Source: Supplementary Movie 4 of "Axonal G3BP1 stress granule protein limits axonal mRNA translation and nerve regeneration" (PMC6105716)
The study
The authors culture sensory neurons from the dorsal root ganglia of adult rats and ask what G3BP1, a protein known for assembling stress granules (RNA-protein assemblies that store mRNA) in other cells, does in axons. They also test short pieces of G3BP1 made cell-permeable by a Tat sequence.

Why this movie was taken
It compares live axons without and with one such peptide, residues 190-208 from the acidic B domain of rat G3BP1. Neurons were transfected with G3BP1-mCherry, shown here as white on black, so the signal reports where the tagged G3BP1 is. Top panel: control. Bottom panel: a different field, after 15 min in 10 µM peptide. Both follow the middle of the axon shaft in a single confocal plane (63x objective), one image every 2 s; the printed clock runs from 0 to 198 s. Scale bars 20 µm.

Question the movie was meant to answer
How is G3BP1-mCherry distributed along the axon, and how does it behave over time, in the control and peptide-treated conditions?

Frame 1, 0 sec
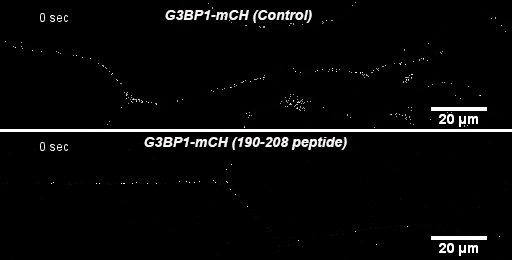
Adult sensory neurons keep mRNAs far out in their axons and translate some of them locally, so the proteins that hold or release those mRNAs help set what the axon can make. G3BP1 is a candidate holder: in other cells it dimerizes through its N-terminal domain, binds RNA through its C-terminal regions, and condenses with mRNA into stress granules, while its acidic middle region tunes that assembly. The Tat sequence should carry the 190-208 acidic-domain peptide across the axon membrane, where it may compete for contacts that hold granules together.

The control axon shows its G3BP1-mCherry as bright points strung along the shaft and crowded where processes meet or the axon widens, with little visible signal between them. Axons can keep stress granule-like RNA stores without any stress (PMC11892601), so some of these points could be resting RNA-protein assemblies, but one image cannot tell a granule from a few detected molecules, and overexpression could promote clustering.

The treated axon, already 15 min in peptide, has fewer, more widely spaced points along its shaft, a small group at its branch point and a few scattered points along the faintly traced branch beyond. That would fit granule disassembly, but this is a different neuron with no pre-peptide image, so lower expression or focus could also explain it. Whether the points move or persist needs later frames.

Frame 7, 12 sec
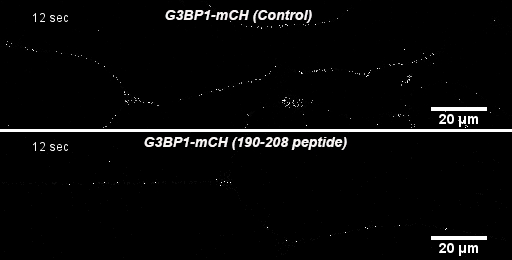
Over these 12 s, both axons keep their overall G3BP1-mCherry distribution, while the individual bright points rearrange within it. In the control, the protein stays concentrated along the shaft and in the same crowded junctions and widenings, so these regions probably hold a lasting local pool. Few single points can be followed from one image to the next, and no group advances in one direction. Granules carried at about 1 µm/s, typical of fast axonal transport, would move 2 µm between images, close to the spacing of the points, so transport cannot be excluded.

The peptide-treated axon remains sparser, with no progressive loss. Its thin branch beyond the junction shows a string of points at 8 s and keeps several to 12 s, but their number rises and falls between images, from about four to about twelve.

Short-range granule motion could produce this turnover, but so could focus or sparse photon detection, so a single point is not yet evidence of an assembly.

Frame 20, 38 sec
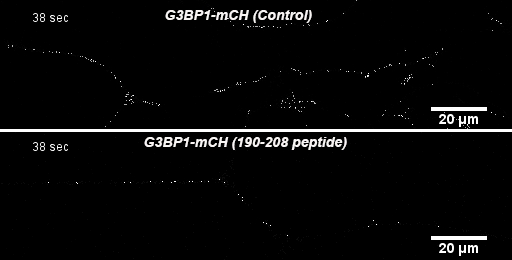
Over these 26 s, both axons keep their G3BP1-mCherry in place without net gain, loss or spread. In the control, the protein stays concentrated at the process junction, in the broad swelling and in the small elongated patch beside the shaft, although the points inside each differ from image to image. Something probably retains G3BP1 there, such as binding to RNA and partner proteins or simply a larger volume of axoplasm. The bare stretch just past the junction lengthens and shortens repeatedly, so it is not a clearing event.

The treated axon remains sparser. Points at its branch point and along the thin branch come and go, even dropping out of the branch point at 36 s, with no lasting decline. If the peptide loosened granules, that change had probably largely settled during the 15 min before imaging; a neuron that simply expressed less would look the same. A very faint trace joins its points and outlines the shaft, the branch point and the branch. Faint specks also lie off the axon but far more sparsely, so the trace is probably real axonal G3BP1, dispersed or merely dim.

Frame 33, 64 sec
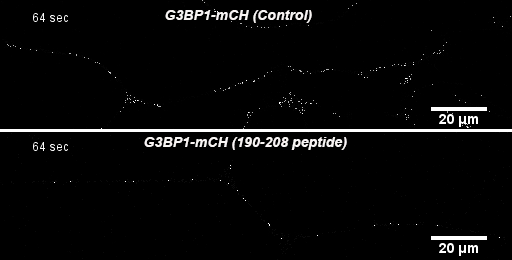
Neither axon shows a lasting redistribution of G3BP1-mCherry over these 26 s, so both still look close to steady state. In the control, the protein stays concentrated at the junction and in the broad swelling. Points in the swelling draw closer together and then spread again within seconds, which is no more than the usual image-to-image variation and not evidence of granule growth or fusion.

In the treated axon, points appear at the branch point, vanish and return, including along a short third process there. The shaft now shows only about six points, but it held nineteen 4 s ago, so this is not progressive disassembly. Faint signal repeatedly follows the axon and broadens at the branch point and again at the lower bend, where the branch itself widens. It therefore probably includes real axonal G3BP1. Dispersed protein released by the peptide would fit, but so would low expression. The control shows much less of such a trace here, which may reflect how its image is displayed rather than an absence of dispersed G3BP1.

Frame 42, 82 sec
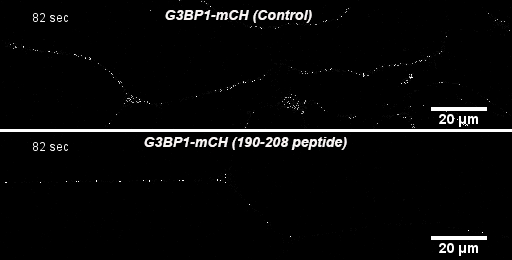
Both axons still hold G3BP1-mCherry in a steady distribution. In the control, a small dip in the shaft keeps bright points in every image through these 18 s, sometimes as a tight, bright cluster. The small patch beside the shaft persists too. An anchored granule cluster would do this at the dip, but so would a slight thickening of the axon, since a wider stretch offers more protein to detect. The bare stretch past the junction carries a few scattered points, again without a travelling front. A faint trace appears along all the control's processes at once at 76 s without any rise in bright points; so abrupt and general a change is probably one of display, not release of G3BP1.

The treated shaft carries more points than at 64 s, while the branch beyond it loses and regains them, ending with few. That argues against ongoing disassembly and does not show transfer between them, because the points cannot be followed.

Isolated points nearly as bright as axonal ones appear briefly off the treated axon at 72 and 76 s, so detection noise probably contributes to the flicker. Recurrence at one site shows a lasting local pool, but not whether granules or a larger volume hold it.

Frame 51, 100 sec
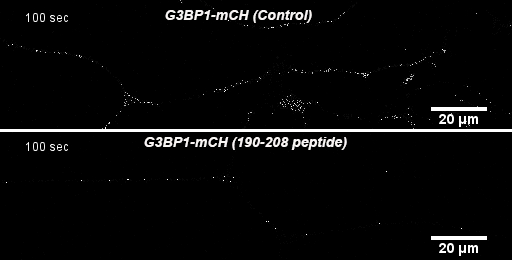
Both axons keep a steady G3BP1-mCherry distribution through these 18 s, and retention in the control remains tied to particular places. G3BP1 at the dip in the control shaft thins to a few points around 86-88 s, then is a tight cluster again at 100 s. The elongated patch beside the shaft keeps its place and orientation throughout. A tethered assembly that shifts slightly through the focal plane could do this, as could a thicker stretch of axoplasm sampled by sparse detection. The broad swelling looks fuller at 100 s, but one such image does not show granule growth.

The treated axon shows no comparably dense site along its shaft. G3BP1 returns most consistently at the branch point, while the branch beyond gains a string of points at 84 and 96 s but has few at 94 s, too abrupt for gradual disassembly. Fewer lasting granules after peptide would fit, but so would a weakly expressing axon that is simply wider at its branch point.

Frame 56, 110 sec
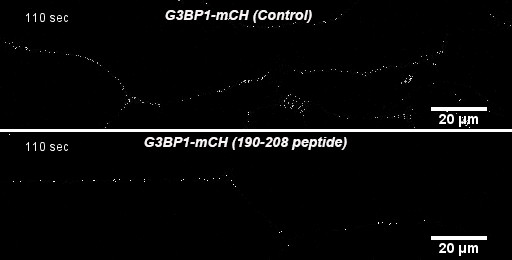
Both axons remain near steady state, and these 10 s separate lasting G3BP1-mCherry pools from passing ones. In the control, the elongated patch beside the shaft and the broad swelling never empty: the patch thins at 106 s and is compact again at 108 s, while the swelling loosens at 104 s and refills by 106 s. The fuller swelling at 100 s was therefore fluctuation, not growth. The dip in the shaft does the same at smaller scale, tight at 106 s and down to a few points at 108-110 s without emptying. Such a swing is what chance detection from a small, steady pool would give, so it speaks neither for nor against one anchored granule there.

In the treated axon, even the branch point loses its bright points at 106 s, then regains them at 108 s, while the branch beyond carries scattered points throughout. Its G3BP1 therefore shows no comparably stable dense pool. Peptide-loosened assemblies would fit, but sparse detection in a thinner or weakly expressing axon would give the same gaps, and neither axon shows directed transport.

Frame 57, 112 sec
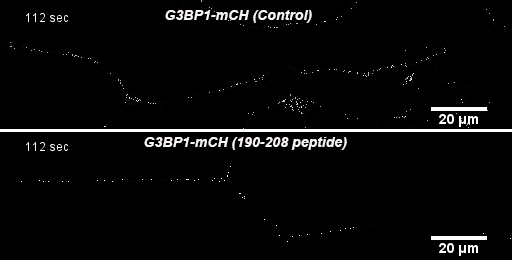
G3BP1-mCherry stays in place in both axons over these 2 s, and the changes are too abrupt to be granules travelling or dissolving. In the treated axon, points on the far part of the branch disappear as a new string appears nearer the lower bend. If this were one group moving, it would have covered roughly 25 µm, more than 10 µm/s and well beyond fast axonal transport, so these are probably different G3BP1 molecules or assemblies being detected along the same process. Points also return along the short third process, showing again that a gap does not mean the protein has left.

In the control, a tight group on the shaft past the junction loosens, so even a cluster can be fleeting in a single image. G3BP1 at the dip is tight again, and the broad swelling and the patch beside the shaft persist, which still favours local retention or thicker axoplasm there. The treated axon's sparseness remains compatible with peptide-loosened granules or low expression.

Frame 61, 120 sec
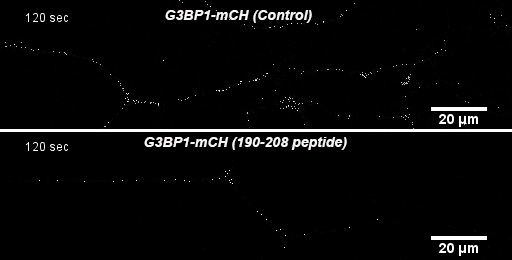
Both axons hold G3BP1-mCherry near steady state over these 8 s, and each place keeps its own level of the protein while the individual points turn over. In the control, the patch beside the shaft stays compact in every image. The dip keeps points throughout and is dense at 120 s, so G3BP1 is repeatedly found there even though no one cluster can be shown to last. A steady pool need not be a fixed one: G3BP1 in stress granules exchanges with the cytoplasm at a pace that depends on the cell, with only about 30% recovering in 80 s in heat-shocked zebrafish brain and faster turnover in cultured cells (PMC6826007). Images like these cannot reveal such exchange without bleaching or photoactivation.

In the treated axon, the far branch regains points at 114 s, just after losing them, which supports reading such shifts as changing detection rather than travel. Its branch point holds a small group at 118-120 s while the shaft is sparse. Some clustering or simply more axoplasm may therefore remain there, so any peptide effect need not be complete; low expression remains possible.

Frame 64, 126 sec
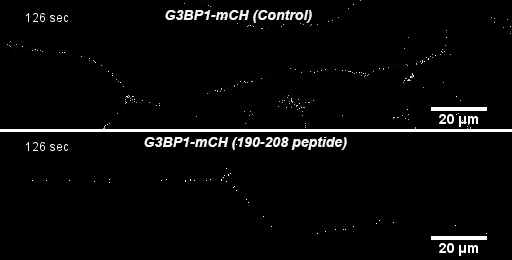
Both axons keep their G3BP1-mCherry near steady state over these 6 s, and the treated branch gives the clearest sign yet that missing points do not mean missing protein. At 122 s the branch has lost nearly all its bright points, though a very faint trace still follows it. By 126 s points are back along both its near and far parts, tens of micrometres apart, with no front spreading from the branch point. G3BP1 was therefore probably present throughout, at a level close to the detection limit. Protein dispersed by the peptide would look like this, and so would low expression.

In the control, the patch beside the shaft and the broad swelling stay populated. G3BP1 at the dip is tight at 122 s, then strung out over several micrometres of shaft on the junction side at 124-126 s. Short-range movement could do this, but with points that cannot be followed it may be chance, so the dip marks a loosely bounded pool at most.

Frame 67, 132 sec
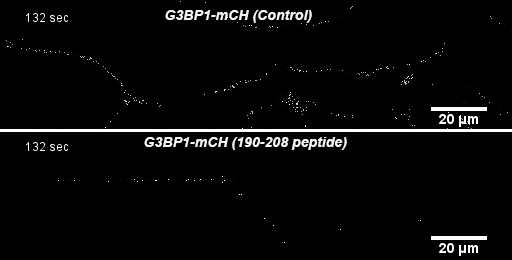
Neither axon redistributes its G3BP1-mCherry over these 6 s, but the control now shows that thin processes can look sparse without any peptide. A fine process leaving the broad swelling carries mostly a faint trace at 126 and 130 s, a few points at 128 s and a short string at 132 s. That resembles the treated branch, so low protein content per length of process, near the detection limit, is probably enough to produce this flicker. Sparseness alone is therefore weak evidence for granule disassembly.

What still sets the control apart is its dense pools: G3BP1 fills the swelling and the patch beside the shaft in every image, whereas the dip thins at 128-130 s and is only partly regrouped by 132 s.

In the treated axon, the branch point regains a group at 130 s and holds only a few points at 132 s, while the branch beyond keeps a scattered handful, near its usual number. The shaft keeps its points too, so this is not a general loss. Weakened clustering and low expression both remain possible.

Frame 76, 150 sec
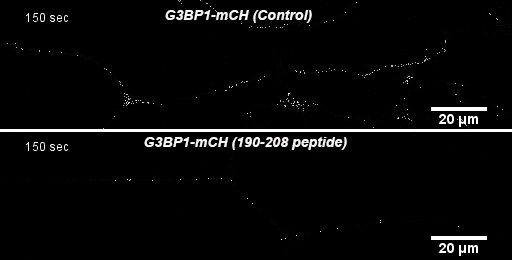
Neither axon shows a lasting redistribution of G3BP1-mCherry over these 18 s, but branch points in both tend to hold more of it than the thin processes they join. In the treated axon, groups of points recur there from 136 to 148 s, several extending into the short third process at 136 and 140 s, and few remain at 150 s. The control junction stays populated throughout and is dense at 150 s, while the shaft leading to it looks sparser, as it has before. In other axons, branch points gather mRNA and translate it locally, so G3BP1 could be retained there with RNA, but extra axoplasm volume would also enrich it.

The control's broad swelling loosens at 140-144 s and refills by 150 s. The patch beside the shaft thins at 150 s but remains, and the dip is tight only at 144 s.

The treated far branch keeps scattered points throughout, so there is still no progressive loss. Peptide-weakened clustering and low expression remain unresolved.

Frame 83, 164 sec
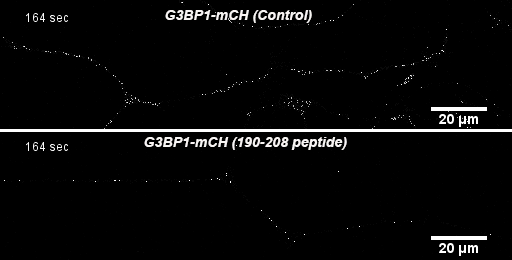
Both axons keep their overall G3BP1-mCherry distribution over these 14 s, and local dips continue to reverse. In the control, the shaft approaching the junction, sparse at 150 s, is well populated by 164 s, and the patch beside the shaft has refilled, so neither had lost its protein. G3BP1 at the dip gathers into a dense group several micrometres long at 160 s, then thins to a few points by 164 s. Granule coalescence and dispersal could do this, but so could chance detection within a local pool. The broad swelling is looser at 162-164 s, within its earlier range.

In the treated axon, G3BP1 appears as a fairly even row along the shaft at 156 s, is sparse at 160 s and extends along it again at 162 s. The branch point holds a small group in most images, reaching into the short third process at 162 s. Such spread fits protein dispersed by the peptide, but a thin, weakly expressing axon would also show single-file points, so the peptide's effect cannot be isolated here.

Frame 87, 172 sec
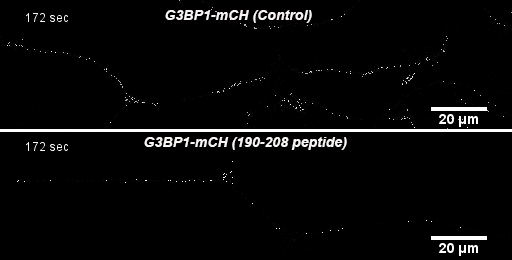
Neither axon shows a lasting redistribution of G3BP1-mCherry over these 8 s, and in both the branching region holds its pool more steadily than the processes joining it. In the control, the junction stays crowded in every image and is densest at 170 s. The process leaving it sideways drops to two points at 168 s, recovers at 170 s and shows one point on a faint trace at 172 s. Because these parts share one axonal network, different expression between neurons is unlikely to explain that contrast; local binding or greater axoplasm volume could.

In the treated axon, G3BP1 forms a small group at the branch point throughout, reaching into the short third process at 172 s, while the branch beyond nearly empties at 170 s and partly refills. Local enrichment therefore persists in peptide over these seconds. Volume alone could maintain it even if granules had loosened, so it does not show that intact assemblies remain.

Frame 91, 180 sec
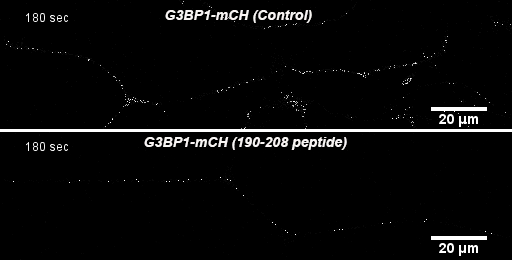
G3BP1-mCherry stays near steady state in both axons over these 8 s, but the small pool at the treated branch point fluctuates widely. Its group falls from about ten points to three at 174 s, returns at 176 s and is down to three again by 180 s, while the faint trace there remains. G3BP1 assemblies are unlikely to dissolve and re-form together this fast, so a small pool near the detection limit is the simpler reading.

In the control, G3BP1 keeps the junction and the patch beside the shaft populated throughout, and the broad swelling loosens only at 174 s before refilling. Larger pools should fluctuate proportionally less, so this steadiness need not mean firmer anchoring. Of the processes leaving the swelling, one gains a row of points by 180 s as another fades to a trace, with no visible transfer between them.

The control's denser pools fit intact granules and the treated axon's smaller ones fit peptide-loosened granules, but expression and axon volume could also set pool size.

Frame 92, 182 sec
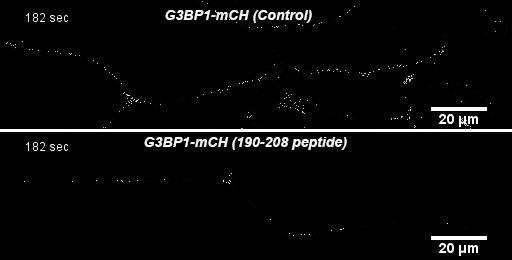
Neither axon shows a lasting redistribution of G3BP1-mCherry over these 2 s. The treated branch point regains a compact group, including points in the short third process, just after falling to about three. This supports the 180 s reading of a small pool that stays in place near the detection limit, rather than assemblies that dissolve and re-form. The branch beyond keeps points around the lower bend but has almost none farther out, which matches its earlier reversals.

In the control, two sites on the same shaft behave differently. G3BP1 at the dip stays grouped, whereas a nearby shallow bend goes from a row of points to mostly a faint trace. Because they share one axon, expression cannot explain this; a larger local pool or retention at the dip could, but so could chance in a single image. The junction and the patch beside the shaft stay dense, and the broad swelling loosens within its usual range. None of this separates peptide-loosened granules from low expression.

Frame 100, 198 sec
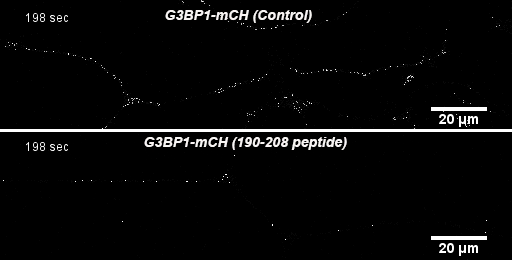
Both axons end the movie with G3BP1-mCherry distributed much as it began. In the control, the protein keeps the junction and the patch beside the shaft populated to the end, the broad swelling is full at 192 s and looser by 198 s, and the dip keeps a few points in every image. The few slow changes look like positional ones: one part of the distal control shaft has moved sideways by about 0.7 µm since the start, and a short process at its end now shows about twice as many points, probably because it has come into focus.

In the treated axon, the branch point falls to one or two bright points at 194-196 s and regains a group at 198 s, while the shaft keeps a spaced row. Points around the lower bend have about doubled since the first 40 s, the opposite of progressive loss.

Across the movie, bright points recur and cluster almost as independent detections from fixed profiles would, so they are poor evidence for individual granules. The lasting difference is that the treated axon carries several times fewer points on shaft and branch point alike. Disassembly completed before imaging could contribute, but lower expression or a thinner axon explains a general dimming more simply; following one axon before and after peptide, with a control peptide, would help separate these.

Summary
Sensory axons carry mRNAs that they can translate locally. G3BP1 holds mRNA in granules, and a peptide from its acidic domain may loosen those contacts; in later work on cortical axons, the 192-205 core of this peptide reduced the size and density of G3BP1 granules after 1 h (PMC11892601). In this movie both axons stayed near steady state from 0 to 198 s. The control kept G3BP1-mCherry at its junction, in a broad swelling, in a patch beside the shaft and at a small dip, none of which ever emptied. The treated axon was already sparser at 0 s, with a spaced row of points along its shaft, a small recurrent group at its branch point and scattered points beyond. Individual points turned over between 2 s images, but losses reversed: the treated branch nearly emptied at 122-124 s and refilled by 126 s. Points returned to the same spot hardly more often than chance, so most of the flicker probably comes from sparse detection of a fairly continuous distribution. Slow changes were small: the control's points fell by about 7%, a part of its distal shaft shifted sideways by about 0.7 µm, and points on the treated branch rose by about a third.

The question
The movie answers this partly. It shows the distribution: both axons hold G3BP1 along the whole shaft and more where processes meet, but the treated axon shows roughly three to six times fewer points along its shaft and about four times fewer per area at its branch point (compare 0, 120 and 198 s). The difference persists, so no disassembly is seen during imaging. Loosened granules could contribute, but disassembly should spread G3BP1 rather than remove it, so a general dimming fits lower expression, a thinner axon or different focus at least as well, unless dispersed protein falls below the displayed range. There is no before-peptide image. Movement is not answered here. The legend to this movie gives granule velocities of 1.38 µm/s in control and 1.48 µm/s with peptide, which would be steps of nearly 3 µm between images, yet no such steps stand out among these points. A large steadily moving fraction would have been noticeable; a few movers, or ones detected only now and then, would not.

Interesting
First, G3BP1 is enriched where processes meet in both axons (0, 120, 198 s), although the treated group is small and fluctuates. Per area, the control junction has about 1.5 to 2 times as many points as the neighbouring shaft; the rest of its crowding comes from its greater width. Branch points may retain RNA assemblies, or simply be thicker. I am fairly sure of the enrichment and unsure of its cause; co-expressing a soluble volume marker and labelling mRNA would test it.

Second, the control's swelling is crowded because it is broad, about 30 µm² at much the same density as the nearby shaft, whereas the patch, about 5 µm long, is nearly three to four times denser than the shaft. The patch is therefore the best candidate here for a concentrated G3BP1 pool, but it has no visible link to the shaft and could be a piece of another process. I am confident of its density and unsure of its identity; photobleaching it and labelling mRNA would help.

Third, a stretch of control shaft just past the junction stays sparse (0, 82, 164, 198 s) between populated segments, despite some fluctuation. It may be thin, out of focus or poor in G3BP1 binding partners. I am moderately sure that the sparseness recurs; z-stacks with a volume marker and RNA labelling would distinguish these.

